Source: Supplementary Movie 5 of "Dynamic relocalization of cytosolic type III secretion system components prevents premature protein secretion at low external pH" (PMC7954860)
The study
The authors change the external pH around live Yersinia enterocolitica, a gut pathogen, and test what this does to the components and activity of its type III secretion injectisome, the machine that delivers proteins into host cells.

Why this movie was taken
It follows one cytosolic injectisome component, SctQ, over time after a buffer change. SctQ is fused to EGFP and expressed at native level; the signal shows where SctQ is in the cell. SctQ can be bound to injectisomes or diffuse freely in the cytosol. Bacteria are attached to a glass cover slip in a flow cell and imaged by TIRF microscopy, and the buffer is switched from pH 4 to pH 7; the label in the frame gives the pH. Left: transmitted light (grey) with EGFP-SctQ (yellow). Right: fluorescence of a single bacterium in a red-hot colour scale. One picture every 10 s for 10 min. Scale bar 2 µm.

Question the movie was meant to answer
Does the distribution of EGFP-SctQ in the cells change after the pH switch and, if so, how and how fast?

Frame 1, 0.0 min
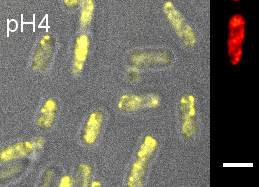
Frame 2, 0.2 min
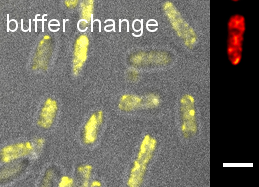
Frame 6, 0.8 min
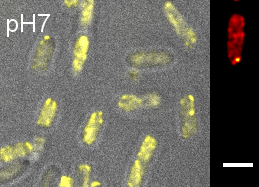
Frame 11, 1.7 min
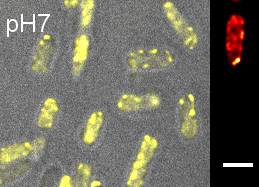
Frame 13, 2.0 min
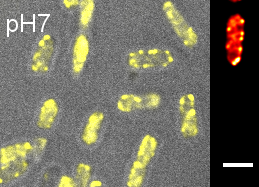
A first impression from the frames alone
A nearly dark cell fills with many SctQ spots without first showing a haze that could supply them. From 0.0 to about 1.7 min one cell of the pair is an outline with almost no EGFP-SctQ signal. By 2.0-2.2 min its area holds many separate spots, while another dark outlined cell nearby stays dark throughout. New synthesis and EGFP maturation are too slow for a step of about 20 s. The cell may therefore already have held SctQ whose EGFP was almost fully quenched, which would mean that some bacteria lose cytosolic pH control at pH 4 much more than their neighbours and regain it within seconds while still able to reload injectisomes. In that case haze brightness at pH 4 would report cytosolic pH as well as free SctQ. The cell could instead have settled onto the glass, or its neighbour could have moved over it.

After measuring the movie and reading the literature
Acid-dimmed tag probably recovers as spots reload
One faint bacterium at acid pH fills with injectisome spots in step with its neighbours after neutral buffer arrives, probably because acid had dimmed the green tag on protein it already held, an average effect the authors measured themselves but which was not tested in this cell.

No measurement here tells the cytosolic pH of any cell, so what follows separates an event that is seen from a cause that is inferred.

Seen: at pH 4 one bacterium at the lower left, cut by the image edge, is an outline with a weak glow. From frame 11, about 50 s after the label turns to pH 7, it gains sharp SctQ spots. Its displayed signal goes from 12-15 to 33 at frame 13 and 49 by frame 18, background below 1. The spot pattern is absent through frame 10, matches the later one at 0.87 in frame 11, and reaches the edge farthest from the bright neighbour. The outline does not jump, though its match across the step (0.88) is the lowest of six regions and the corner drifts slightly. Settling or overlap is unlikely, not excluded.

Two corrections: a faint haze filled the cell beforehand, and the 'dark' comparison cell began brighter and faded before the field responded. Of four faint objects, two gained many spots and two did not. All 14 segmented objects brightened, three of them more than twofold, starting together where timed (nine cells).

Inferred: SctQ was present with its acid-sensitive tag dimmed. The authors measured this on average: free EGFP falls to about a third at external pH 4, a control requested by a reviewer. A threefold recovery is thus ordinary, and this cell's larger value shrinks to two- to two-and-a-half-fold once a hidden display floor is allowed for. Against a pure dimming account, the interior dips before it recovers, and in the second faint cell it ends only about 1.2x higher; gathering of protein at the lit membrane must contribute. Movie 4's overlay shows little fall when acid arrives. I put dimming as the main cause at about 65%.

Open: whether some cells lose pH control more than others. Lightly clipped cells differ, 1.6x against 2.9x. In Movie 3 a cell's rebound in cycle 1 predicts cycle 2 (0.73, n = 18) but not cycle 3 (about 0.04, by hand), and no cell in Movies 3 or 4 goes nearly dark. Elsewhere, apparent single-cell pH differences with a GFP sensor were traced to uneven expression. I rate this reading at 0.15, and the finding as mainly explained by the source paper.

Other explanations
1. Illumination and detection geometry: protein moving to the membrane near the glass is lit and sharpened more than cytosolic protein in TIRF with deconvolution (about 20% as main cause, a likely contributor). For: spots lead and the interior of C hardly gains. Against: A's interior ends about 2-2.9x higher; EGFP itself dims at pH 4 in the authors' control.

2. Display floor plus deconvolution making a faint cell look empty (about 10% as main cause, almost certain contributor). For: background clipped near zero; the offset test halves the rise. Against: affine scaling predicts the largest gains in the brighter cells, yet C and 3 gain 42-45 and cell 1 gains 25.

3. Settling, tilt or focus change, or neighbour moving over (under 5%). For: A has the lowest outline correlation (0.88) and its region drifts slightly. Against: no jump at the step, contrast kept, spots on the far edge, synchrony with the field.

4. New synthesis and maturation (under 1%): too fast; pre-labelled Halo-SctL rebinds from the old pool.

5. Out-of-focus light or autofluorescence as the early haze: possible for B and the blob beside C, which fades from 16 to 3 in frames 9-12 without spots. It could also be part of A's early haze, but does not explain A's gain.

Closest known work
Nearest: PMC7954860 (source, text and figures opened): average dimming of cytosolic EGFP at external pH 4 and quick recovery of mean cytosolic pH. What is left as new is only the uneven dimming and recovery between cells in this movie, which is not shown to be uneven pH.
PMC5686162 (passages opened): single Salmonella and E. coli cells in acid; plasmid pHluorin gave varied apparent pH, which the authors did not see with a dye sensor and attributed to the sensor's uneven expression. Same: apparent variation with an acid-sensitive GFP. Differs: other species, pH 5.6, no injectisome. A caution for the present reading.
PMC4694651 (passages opened): E. coli tracked singly at pH 6 keep pH homeostasis; cites Martinez et al. 2012 on individual cells under acid stress, which I could not open.
PMC12376730 (passages opened): Xanthomonas sorting platform attaches in response to acid pH, the opposite direction; no single-cell dimming in the passages read.
PMC12879742 (not opened, abstract only): dye sensor for pH in single bacteria.

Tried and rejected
Duplicated or spliced frames: none (minimum difference 10.6). Focus: sharpness flat. Drift: small, but largest near A. Display scaling: amplifies the effect but does not order the cells as seen. Field position in Movie 3: no link with distance from centre, a weak one with x; nearest neighbours unlinked (-0.03). Movie 4 as mirror test: overlay and red-hot panel disagree, so it does not settle dimming, and its overlay counts against. A first Movie 3 pass included the scale bar as a cell; removed in a check. Stable cell identity of rebound over three cycles: held for cycles 1-2, failed for 1-3. Onset values are noisy (cell 10 passes half-rise before its onset threshold). Movie 3's description says 10 s per image, its stamp advances about 30 s per decoded frame. An earlier draft said that haze and spots rise together and that A lags its neighbours; the numbers in checks do not support either, and both were dropped. Calls are used up, so no test was added.

